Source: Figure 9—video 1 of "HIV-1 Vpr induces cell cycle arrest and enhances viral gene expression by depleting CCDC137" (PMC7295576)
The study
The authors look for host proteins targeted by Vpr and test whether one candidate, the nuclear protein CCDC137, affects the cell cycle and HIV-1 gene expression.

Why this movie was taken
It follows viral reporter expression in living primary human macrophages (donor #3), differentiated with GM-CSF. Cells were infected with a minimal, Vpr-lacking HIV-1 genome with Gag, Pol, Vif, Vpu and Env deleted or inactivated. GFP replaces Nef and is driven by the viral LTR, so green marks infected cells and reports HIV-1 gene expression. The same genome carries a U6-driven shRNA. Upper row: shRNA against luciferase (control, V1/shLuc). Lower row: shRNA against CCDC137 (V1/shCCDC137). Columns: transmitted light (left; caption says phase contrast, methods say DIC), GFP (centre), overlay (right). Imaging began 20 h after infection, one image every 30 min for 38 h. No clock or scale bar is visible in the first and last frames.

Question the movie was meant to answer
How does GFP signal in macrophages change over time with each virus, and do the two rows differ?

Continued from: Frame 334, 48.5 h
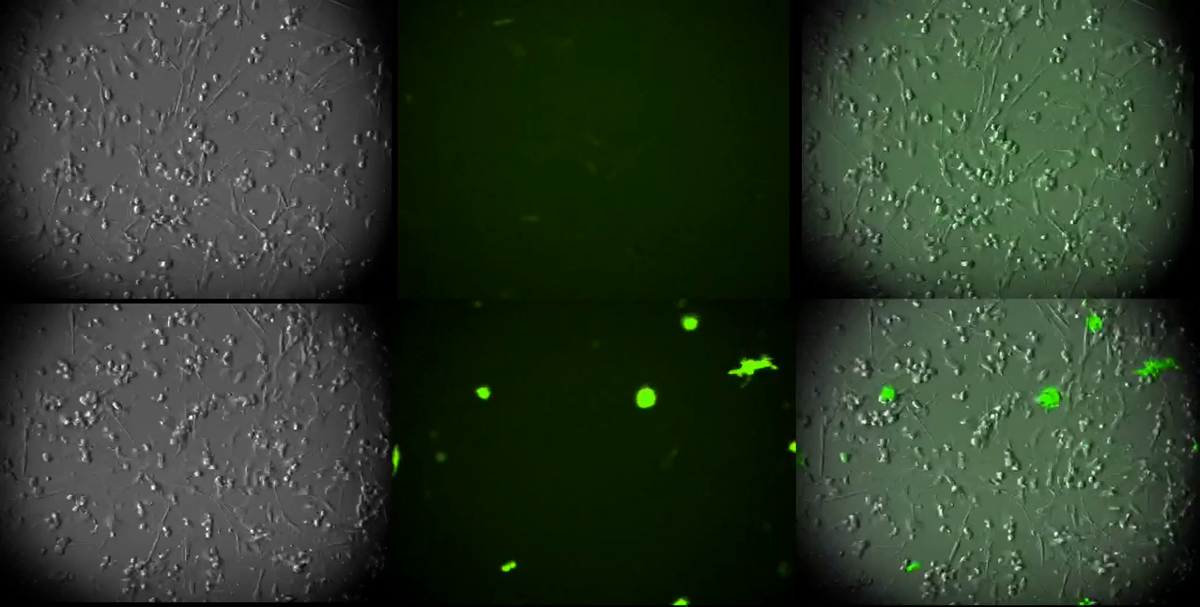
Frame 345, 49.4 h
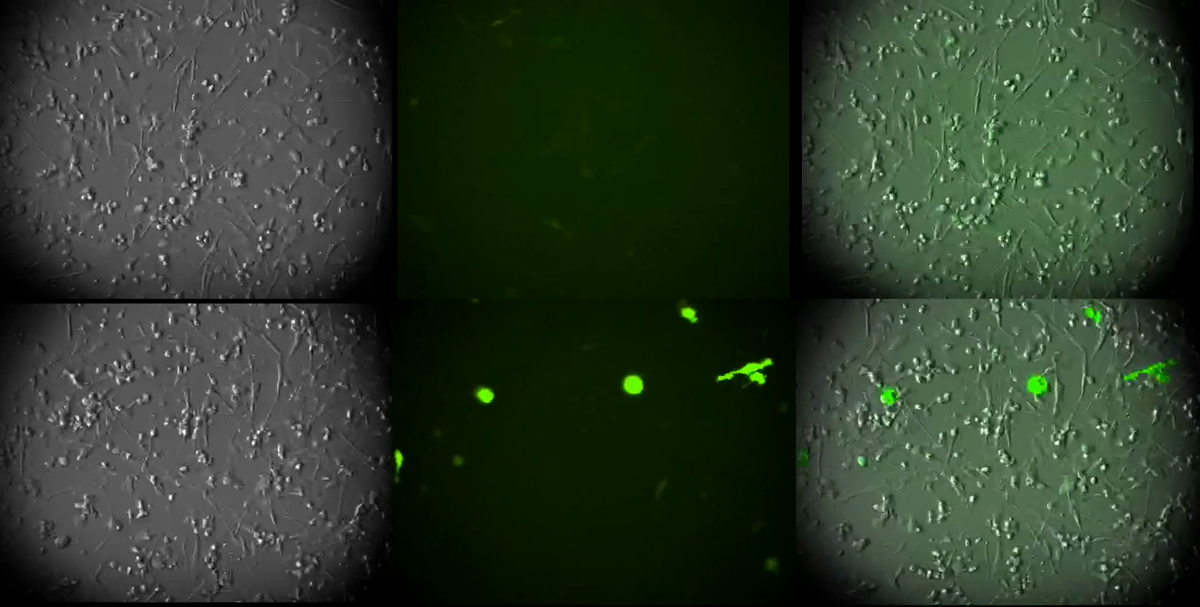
The infected shCCDC137 macrophages go on sorting themselves by migration while their GFP stays high. The ragged body stretches into a long slanted strand, and by 49.4 h a compact lobe with a fine process hangs beneath it, almost separated. That favours two adhering cells sliding apart, though they have not clearly parted. The central expresser shifts while staying round, and its neighbours move differently, so this is real locomotion rather than field drift. Round shape therefore does not mean it is immobile or dying. The upper cell loses its roundness and puts out a small lobe.

The compact low expresser probably crawls to the lower edge by 48.9 h and is gone by 49.4 h, though detachment is possible. Two edge cells also leave, so fewer bright cells here probably reflects departure rather than LTR shutdown. A dim cell becomes more visible low at the side, probably by moving in or into focus.

The shLuc expressers move and bend but remain barely detectable, with no delayed GFP rise.

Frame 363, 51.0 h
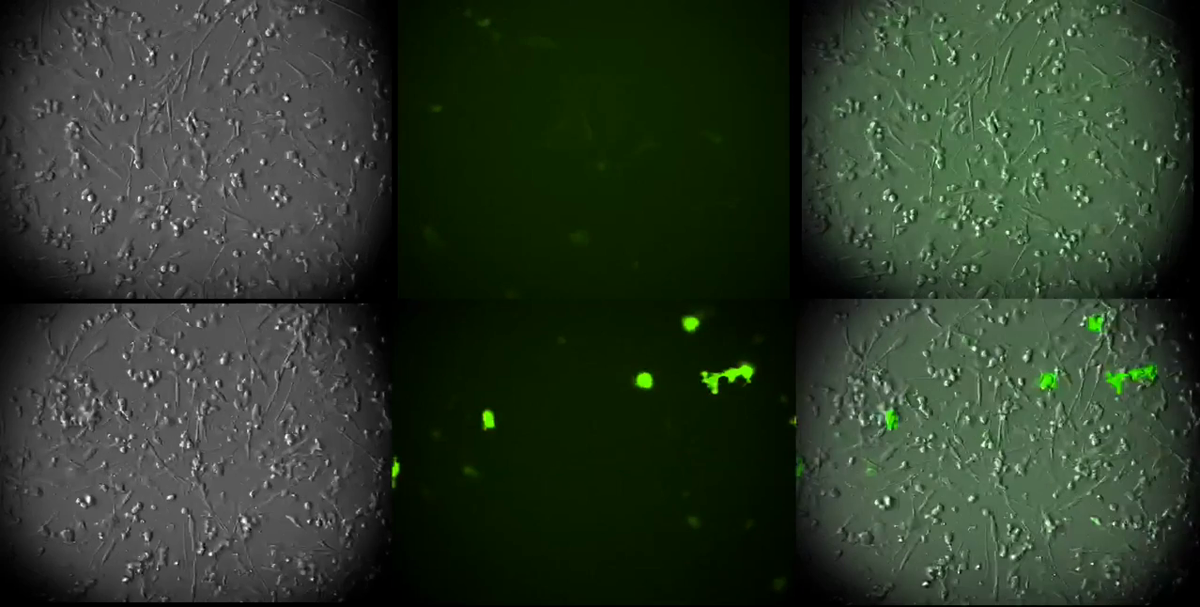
The infected shCCDC137 macrophages are still alternating between compact and spread shapes, with no lasting GFP loss. In the side chain, the lobe that looked ready to separate is drawn back into a thick head with a trailing process by 50.0 h. By 51.0 h the chain has reopened into two lobed masses at either end of a narrow, beaded bridge, so the pair pulls apart and re-contracts without letting go.

The upper cell withdraws its small lobe and rounds up, while the central one loses its smooth outline. The inner expresser stays round as it starts to travel, then elongates along its path by 51.0 h, as expected of a crawling cell repolarising, probably through actin remodelling. The dim low cell near it spreads and fades, more likely by flattening than by GFP breakdown. Another expresser just reaches the field edge.

In the shLuc culture more cells become discernible, about twelve by 51.0 h, and their summed faint signal roughly doubles. The step is abrupt at 50.0 h, so sharper focus may contribute, but new cells crossing the threshold or crawling in are also likely. None becomes bright, so weak LTR output is shared by more cells rather than rising strongly in any one.

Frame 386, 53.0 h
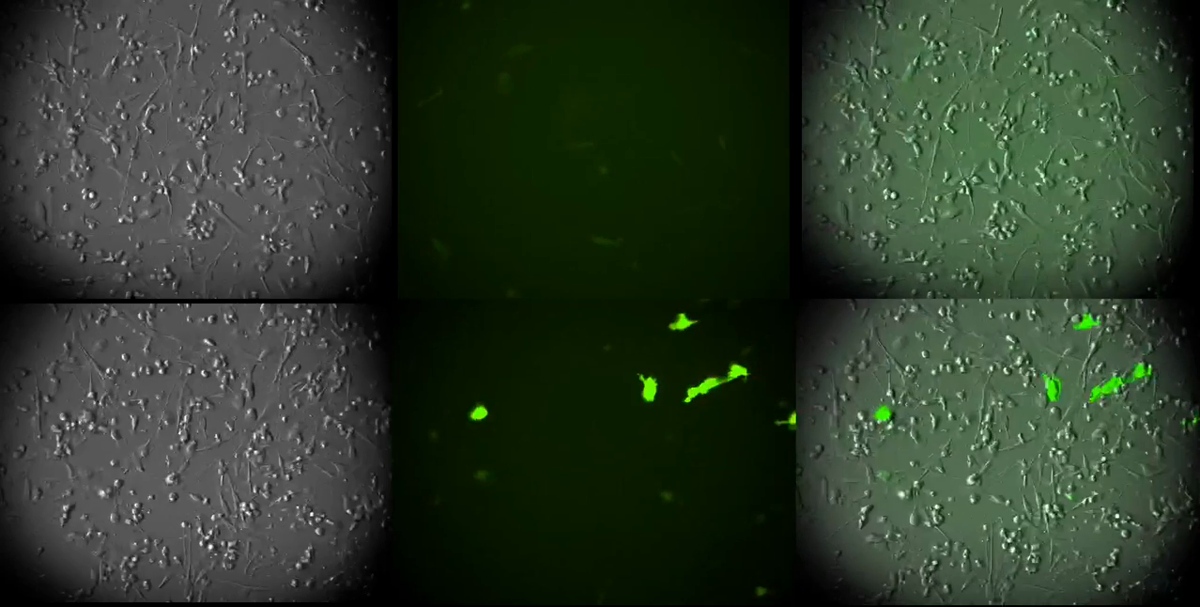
The infected shCCDC137 macrophages are switching from rounded to polarised shapes, which shows that the round, bright cells were alive and between bouts of crawling. The central expresser is round at 51.7 h, sends out processes by 52.0 h, then turns and moves as an elongated body with a fine process at one end by 53.0 h. The upper cell follows later, becoming pointed at 52.6 h and star-shaped at 53.0 h, while the inner one shortens and rounds. This asynchrony suggests each cell cycles independently through actin-driven protrusion and retraction.

The side chain draws into a round head and a long body joined by a thin strand at 52.6 h, then thickens again; this leans toward two adhering cells, though they never part. Another expresser enters at the edge, extending a process inward.

Even thinned cells stay near maximum display brightness, so saturation probably hides GFP changes and understates the gap with shLuc. One shLuc expresser lengthens but remains very faint, so its weak LTR output persists.

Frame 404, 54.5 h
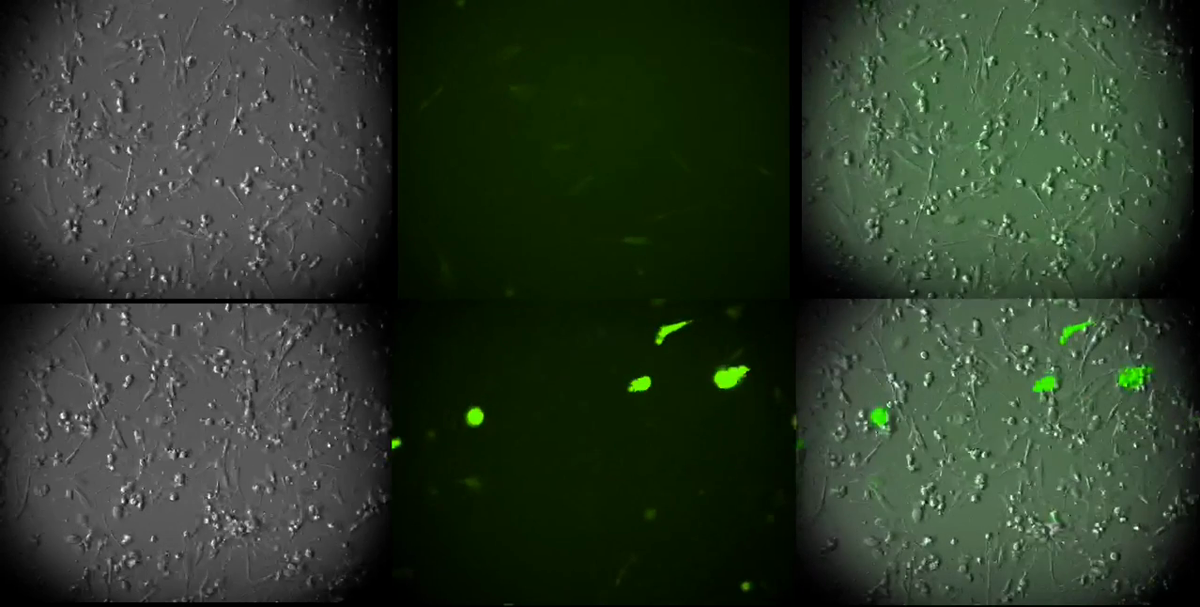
The infected shCCDC137 macrophages are repolarising and contracting independently while GFP stays high. The upper cell draws its star-like processes into a rod by 53.5 h, then bends into a crawling shape, with a broad end and a long thin tail, by 54.0 h. The side chain does the reverse: its long body and bridge collapse within half an hour into a rounded lobe against a pointed one, and by 54.5 h they form one compact mass. Such fast shortening probably reflects actomyosin contraction and loosened adhesion. The two lobes at 54.0 h still suit an adherent pair, but merging outlines cannot distinguish overlap from a single cell.

The inner expresser rounds up again, and the central one alternates between smooth and angular outlines. The side-edge cell withdraws its process and has largely left by 54.5 h, while another bright cell enters at the opposite edge from 54.0 h.

In the shLuc culture, a faint elongated expresser low in the field shifts sideways without brightening, so cells there remain motile while LTR output stays low.

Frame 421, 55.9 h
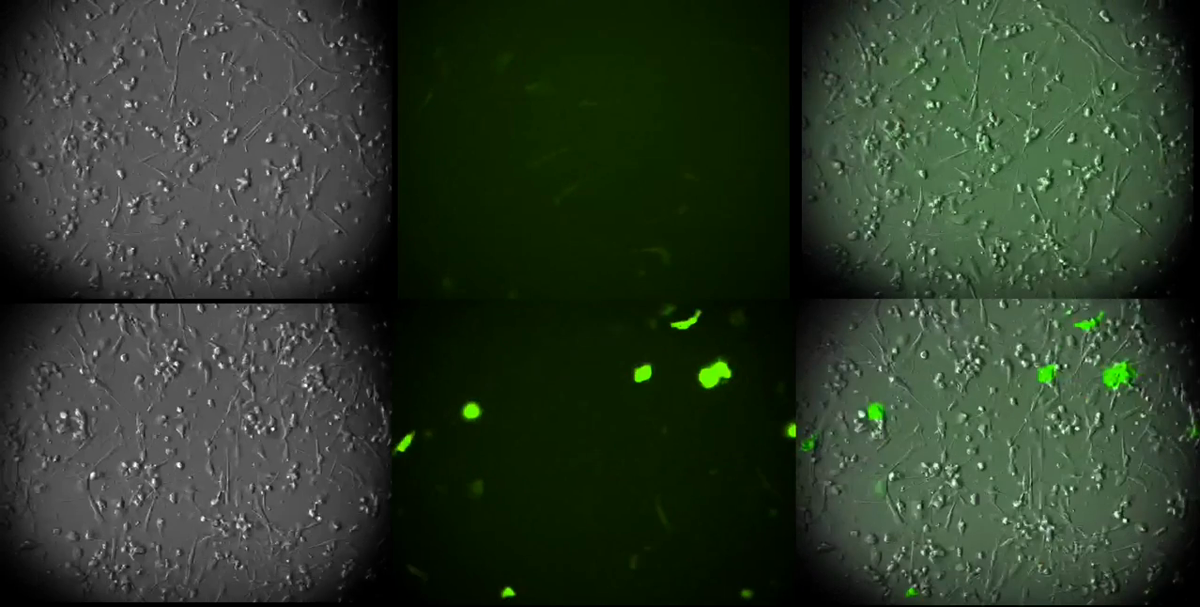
The infected shCCDC137 macrophages go through another round of stretching and recoil with no visible GFP loss. The compact side mass opens into a round body and a smaller lobe by 55.0 h. By 55.4 h the lobe is ragged, with fine processes, and linked only by a thin bridge, but by 55.9 h both parts have pulled back together. The smaller lobe probably protrudes and grips the substrate, then actomyosin tension retracts it. Two masses reappearing after each contraction lean toward an adherent pair, although the link never breaks.

The upper cell lengthens its tail, then curves into a crescent, while the central one loses its lobes and becomes compact. Bright expressers enter further at one side, return at the other from 55.4 h, and appear at the lower edge from 55.0 h, so strong LTR output again extends beyond this field.

The low shLuc expresser stretches and then bends into a hook by 55.9 h, yet stays very faint: it is evidently motile, but shows no late rise in reporter.

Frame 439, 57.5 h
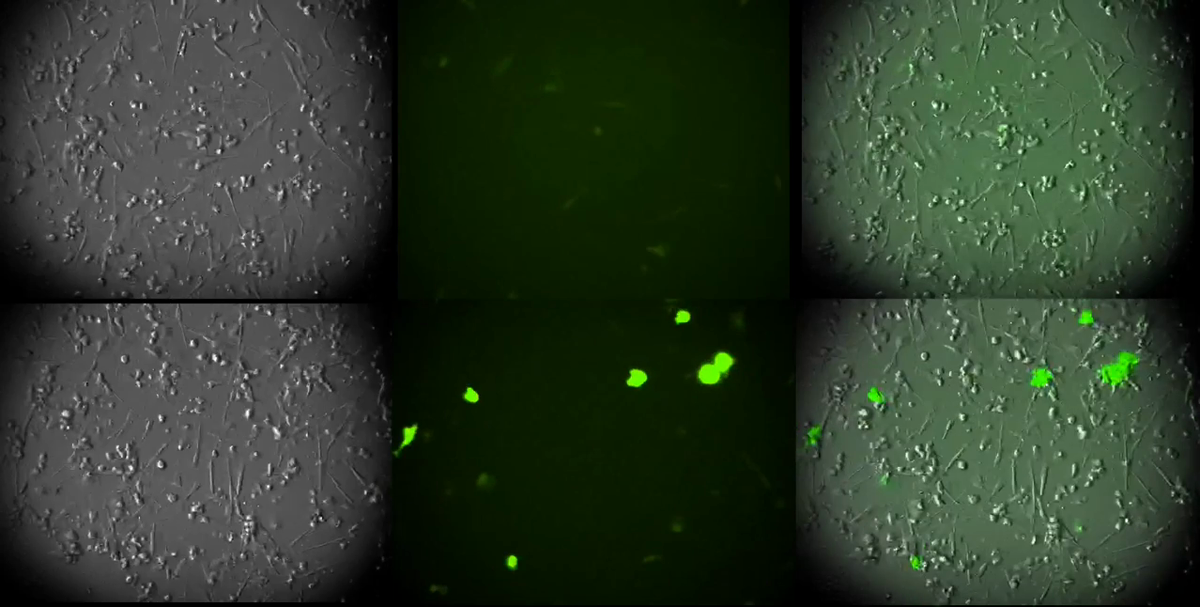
The bright shCCDC137 macrophages are mostly contracting now, with no visible GFP loss. The upper cell shortens from a crescent at 55.9 h to an oval at 57.0 h and a compact body at 57.5 h, probably as actomyosin tension pulls in its released tail. The side mass settles into two smooth, rounded bodies with a sharp notch between them. This further favours an adherent pair; a late division could look similar, but two lobes have recurred for hours without parting.

The central cell briefly elongates at 56.5 h, then rounds up again, while the inner one moves steadily and becomes angular. One expresser crawls in from the lower edge as another leaves at the side by 57.5 h. A dim elongated cell low in the field also seems to become compact, yet stays dim, so provirus output still varies.

The hooked shLuc expresser contracts into a small wedge and remains very faint. Concentrating its GFP reveals no hidden strong expression, so low LTR output persists nearly to the end of the recording.

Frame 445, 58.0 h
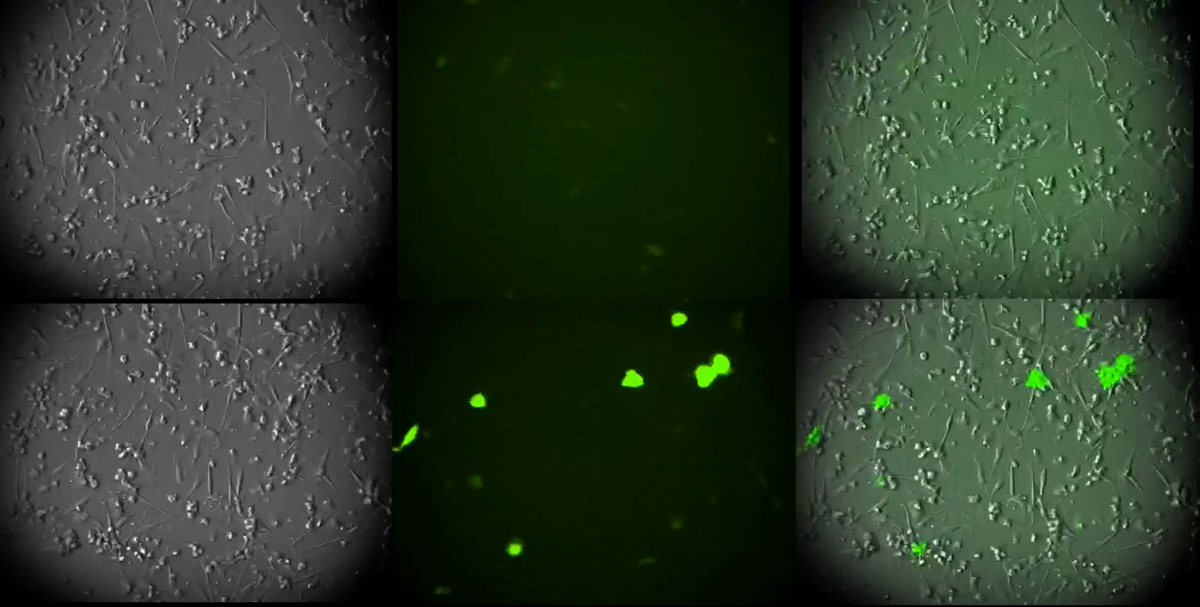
At the end of the recording, the shCCDC137 macrophages are still crawling and highly GFP-positive, so roughly a day of strong reporter expression has not stopped their movement. In the side pair, the lower body goes from round to pear-shaped while the upper stays round. They remain joined, so an adherent pair is still the likeliest reading, though fusion since they last parted cannot be excluded. The central cell becomes triangular, the edge cell narrows into a spindle with a trailing process, and the low expresser moves further inward. Such half-hour changes probably reflect actin remodelling, not altered LTR output, although saturation could hide GFP changes.

The shLuc wedge-shaped cell stays faint, and a small central one loses contrast as the signal there spreads. About nine or ten faint control cells are discernible, somewhat more than at 35 h, but none has become bright. Overall, the control provirus is active but weak, which supports CCDC137 restraining HIV-1 expression. One field from one donor cannot exclude unequal infection, and knockdown is not measured here.

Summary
In these macrophages, a provirus lacking Vpr drives GFP from its LTR, while its own shRNA should deplete CCDC137 (or, in the control, target luciferase). GFP is generally long-lived, so its level sums past LTR output. At 20 h, about eight shCCDC137 cells were already faintly positive and no shLuc cell clearly was. The shCCDC137 cells brightened steadily and were strongly positive by 37.5 h. Weak shLuc expressers appeared at about 27-30 h; about seven were visible by 35 h and nine to fourteen from 50 h, but none became bright. The control provirus is therefore active but weak, with new faint cells still emerging late. Some shCCDC137 cells also stayed dim, so output varies between cells.

The central shCCDC137 cell's summed signal about doubled between 38 and 48 h, then levelled off, although clipping could hide further gain. From about 37 h the most visible changes were crawling, rounding and stretching, probably actomyosin-driven, and cells entering and leaving the field. Strong expression did not visibly stop movement.

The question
The rows differ strongly. GFP in shCCDC137 cells rises from faint (20 h) to intense (37.5 h) and stays high (47-58 h). GFP in shLuc cells appears about 7 h or more later, spreads to a few more cells, and remains barely above background whether cells are compact or stretched; even the brightest give about a tenth or less of a leading shCCDC137 cell's displayed signal. The companion recording from donor #4 shows the same direction, with a slow late rise in many weak control cells. This supports CCDC137 restraining HIV-1 expression.

The movie answers the descriptive question clearly but the causal one only partly. It shows one field per virus from one donor, without measured knockdown or infection. Lack of infection cannot explain the faint expressers, but unequal dose or provirus copies per cell could contribute. Saturation and migration also prevent reliable rates, fold changes or counts of positive cells.

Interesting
1. GFP is already visible in shCCDC137 cells at 20 h, although knockdown must follow viral DNA synthesis. The same early gap appears in donor #4, so chance in one field is unlikely. CCDC137 may turn over quickly, or these cells received more virus. Confidence in the cause is low. Test: time-course CCDC137 staining and proviral DNA measurement, with matched doses and an shRNA-resistant CCDC137 rescue.

2. Dim cells persist beside bright ones in the shCCDC137 culture (37.5-58 h). Integration site, provirus copy number or incomplete knockdown could set output. The variation is fairly certain, its cause unknown; focus and flattening contribute. Test: unsaturated z-stack tracking with a constitutive second reporter, then single-cell CCDC137 and viral RNA measurement.

3. A bright side pair repeatedly stretches and recoils. A thin dim cell and a bright neighbour came together there by 36.6 h; two bodies were separated by dark gaps at 41.5 and 45.5 h, but from 46.5 h they no longer part. Two adhering cells are likeliest, with moderate confidence; late fusion remains possible. Test: nuclear and membrane markers at higher magnification, and mixed cultures carrying two differently tagged viruses to detect cytoplasmic mixing.

